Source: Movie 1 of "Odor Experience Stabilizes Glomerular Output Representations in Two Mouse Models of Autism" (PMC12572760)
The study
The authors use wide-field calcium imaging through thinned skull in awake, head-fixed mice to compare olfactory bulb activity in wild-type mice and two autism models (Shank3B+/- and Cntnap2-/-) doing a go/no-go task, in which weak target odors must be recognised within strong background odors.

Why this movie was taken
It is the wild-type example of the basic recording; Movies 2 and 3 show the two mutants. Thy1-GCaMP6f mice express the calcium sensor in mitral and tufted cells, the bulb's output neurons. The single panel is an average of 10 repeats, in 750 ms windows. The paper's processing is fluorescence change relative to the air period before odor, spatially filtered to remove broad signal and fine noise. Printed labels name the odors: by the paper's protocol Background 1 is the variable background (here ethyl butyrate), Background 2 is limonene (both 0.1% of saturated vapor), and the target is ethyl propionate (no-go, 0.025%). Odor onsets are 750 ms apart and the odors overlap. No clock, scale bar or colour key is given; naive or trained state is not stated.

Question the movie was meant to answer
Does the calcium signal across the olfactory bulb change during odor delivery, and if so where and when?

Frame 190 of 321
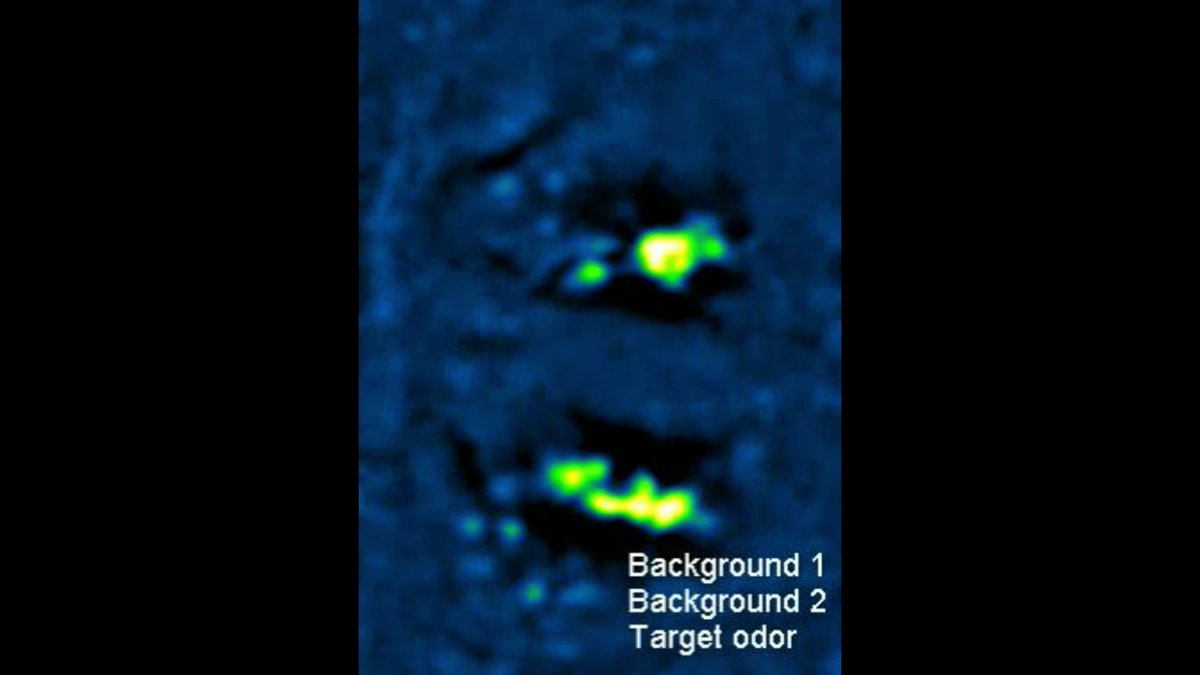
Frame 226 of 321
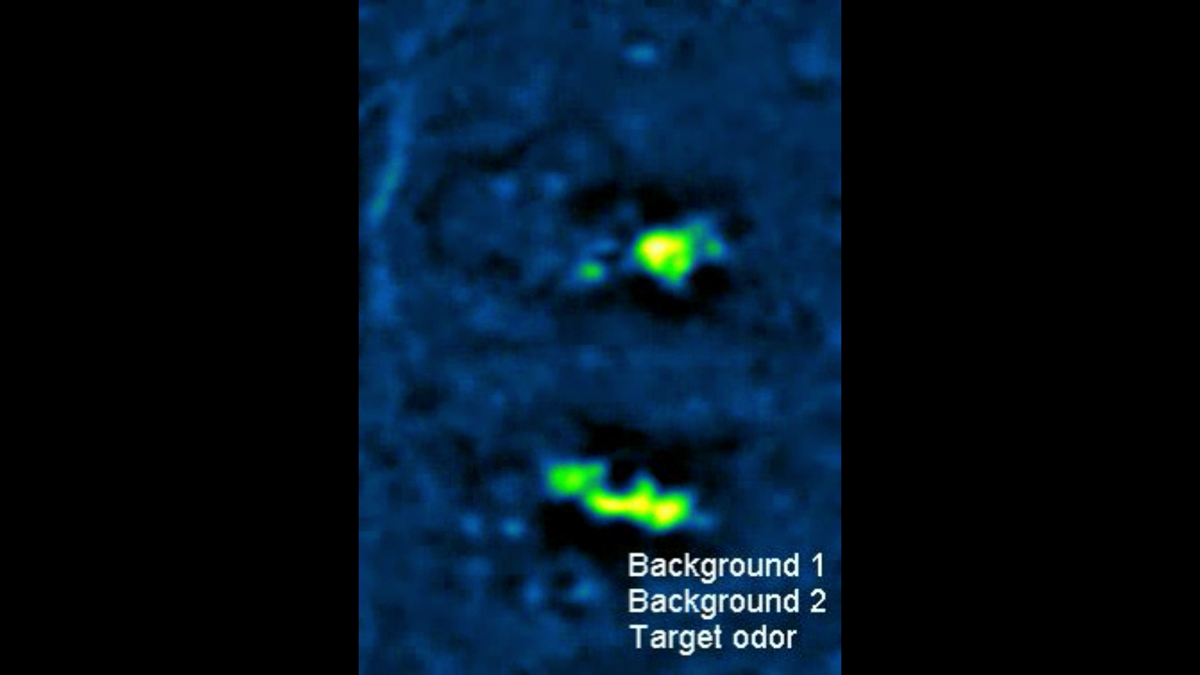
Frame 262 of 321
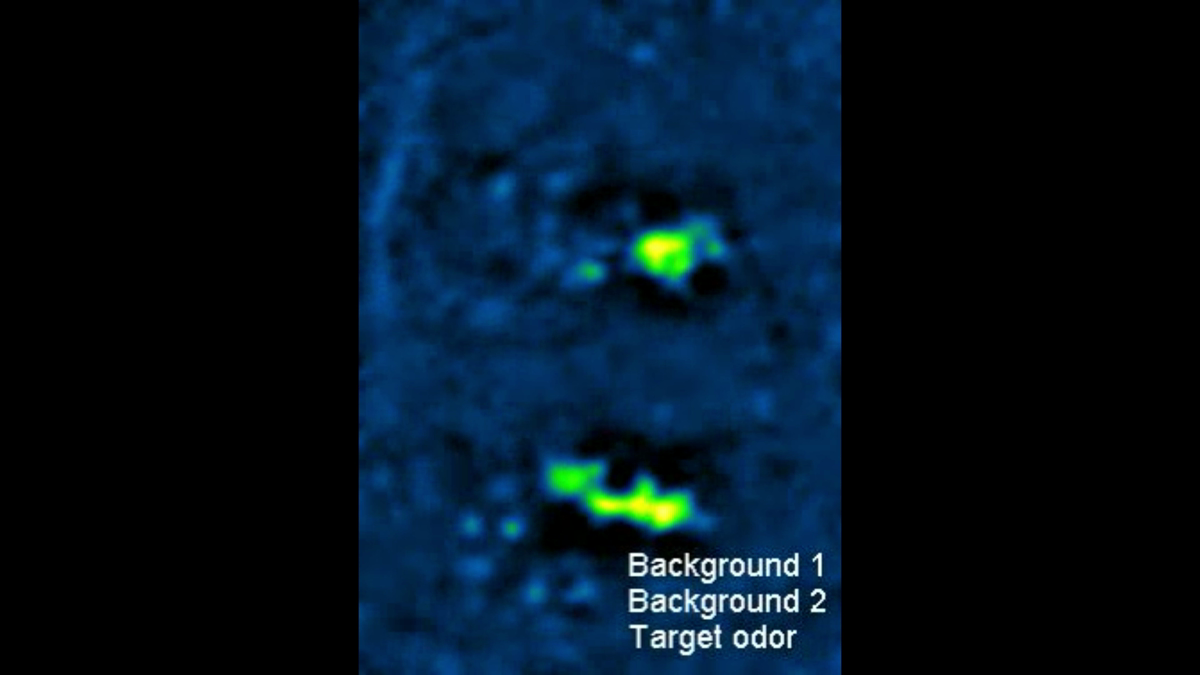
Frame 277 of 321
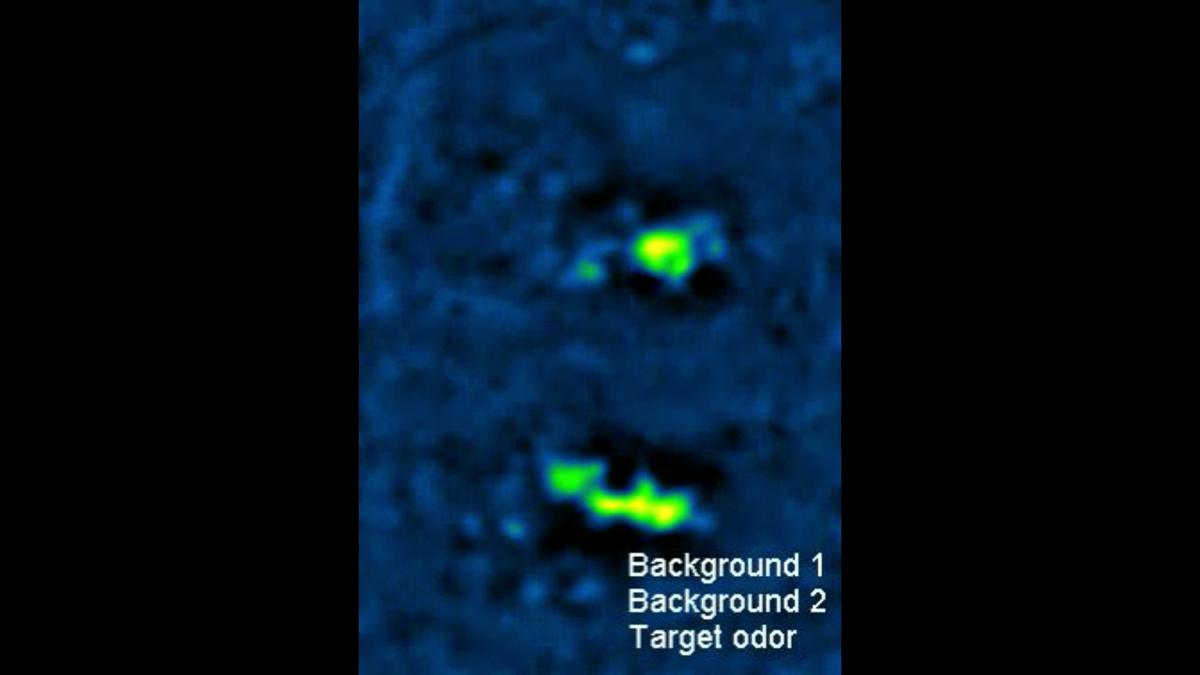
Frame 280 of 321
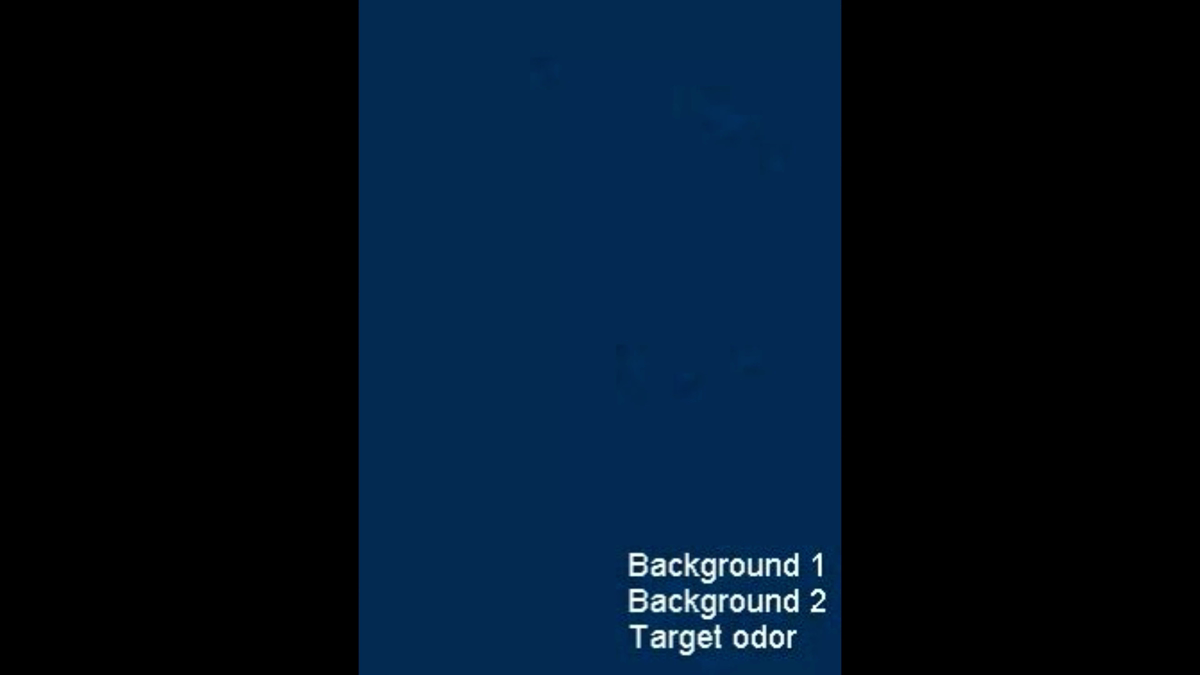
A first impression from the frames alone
Mirrored redistribution of output-cell calcium inside the main clusters after the target label. Seen: from about frame 166 one part of each main cluster strengthens, peaks near 187-196 and stays prominent to the end, while the core driven first by ethyl butyrate only returns to its earlier level. In the label-side bulb a chain of separate foci becomes a continuous strong band. Inference: weak ethyl propionate, at a quarter of the background concentration, may drive its own subset of glomeruli within a map already driven by a similar ester, so the target appears as a changed ratio between neighbours and not as a new location. Late limonene input or slow recruitment by ethyl butyrate are the main alternatives.

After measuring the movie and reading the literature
Target odor brightens spots beside background-odor spots
In one averaged recording from one normal mouse, 3 of 12 active spots, all close to spots already lit by the background odor, brightened about a third of a second after the target odor was switched on, most likely because the two similar odors share and adjoin the same input units, which is already known.

Whether the target odor causes this change cannot be decided from the released movies: all three contain the target, and none gives backgrounds alone, target alone or a shifted onset. What can be checked is whether the brightening is real and when it happens.

It is real, and small in extent. In this wild-type average, 3 of 12 active foci, two in the lower bulb and one in the upper, step up by 50-73 display units at the expected arrival of ethyl propionate. The same measure gives 0 of 12 rises at two air times and four later times, and 1 of 12 at limonene arrival. The rises follow a plateau and exceed its extrapolation. Image shift explains 2-4% of the residual.

Much of the first wording fails. The bulbs' change maps do not match as mirror images (0.08, within chance). Most of the change is addition, and the upper bulb's losses include one fitted as starting before the target label. The lower focus had already risen during limonene.

Timing favors the target: ethyl butyrate needed 14-16 file frames from label to response, and the later step begins after 11-20. Vessel-like lines appear in the same interval, and one fit starts as early as the foci; the bright ones are smaller and the left-edge one keeps ramping after the foci have finished. Blood-related contamination is likely in late frames but unlikely as the main cause.

It does not clearly repeat. Movie 2 has 22 of 70 foci rising at target arrival, but 13 of 70 at limonene arrival; Movie 3 has 1 of 60 rising and 21 of 60 falling. Both are noisier, mutant recordings.

The paper already plots most of it. Figure 1E shows the lower bulb, with the more continuous band in the target panel. Figure 3C shows a wild-type glomerulus and Figure 6D a wild-type average, for these three odors, rising after the target. The passages I read do not discuss neighbor ratios.

The explanation is also known. The group's earlier paper reports strong overlap between target and background glomeruli; mixture maps are near combinations of component maps; similar odorants activate neighboring glomeruli. By the printed estimates, the target is about 12 ppm against 16.8, so added activity is unsurprising. I judge this an ordinary, well-timed probable target response in one mouse. What is left as new is an illustration; mechanism and generality are untested.

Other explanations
1. Delayed limonene drive or slow ethyl butyrate recruitment: about 15%. For: limonene-period step of the lower focus; drift and change maps share direction. Against: plateau of about 30 frames, then a steeper step at target latency. Untested without background-only trials.

2. Blood-volume change as main cause: about 5%, though it probably contaminates late frames. For: left-edge line 27 -> about 60 and dark diagonal 29 -> 6 emerge; one fit of the left-edge line starts at frame 151, no later than the foci. Against: bright lines gain only 20-32 units versus 59-86 in the rising regions, and the left-edge line ramps until about 207. A raw or isosbestic channel would be needed.

3. Larger sniff or licking: about 4%. For: breathing-like oscillation; the step overlaps an inhalation. Against: isolated foci do not step (-7 to +3); the figure version is correct rejections. Sniffing for this mouse is not shown.

4. Motion: about 1%.

Contributors, not rivals for the whole: the broad spatial subtraction can deepen falls beside a riser but cannot create a new local rise (inference). Clipping could hide changes in near-white cores, but the lower core is dimmer after the step.

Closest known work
Nearest: PMC9925783 (opened in part; Li et al. 2023, same group, odors and task): target-activated glomeruli overlap strongly with background-activated ones (47.8% per contextual background, 85.6% for at least one). Left as new: only an illustration, in one mouse, of adjacent foci changing ratio as the odors are added in sequence.

PMC3243692 (opened by passages): mitral/tufted maps of binary mixtures are nearly combinations of the component maps, no new glomeruli, mostly hypoadditive, with neighboring 'border' glomeruli each driven by one component. Differs: odors given together; I did not establish a pair of ethyl esters.

PMC9352350 (opened by passages): structurally similar odorants activate distinct but neighboring glomeruli. Differs: single odorants, sensory input.

PMC5719977 (abstract in search 19 only, not opened): mitral cells and odors on continuous backgrounds.

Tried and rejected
Image shift plus gain (rejected). Continuation of a slow trend (rejected for the step's size). Strict mirror symmetry (not supported). Vessel-like structures as main cause (smaller, left-edge one slower to finish). Regions misplaced by about 20 px (discarded). Added in the recheck: automatic foci with the same step statistic at target, limonene, air and late times; it keeps the step in Movie 1, is ambiguous in Movie 2 and goes against it in Movie 3. My first version said Movie 2 had no target step; the count makes that too strong. One search on hemodynamics; nothing from it was opened.

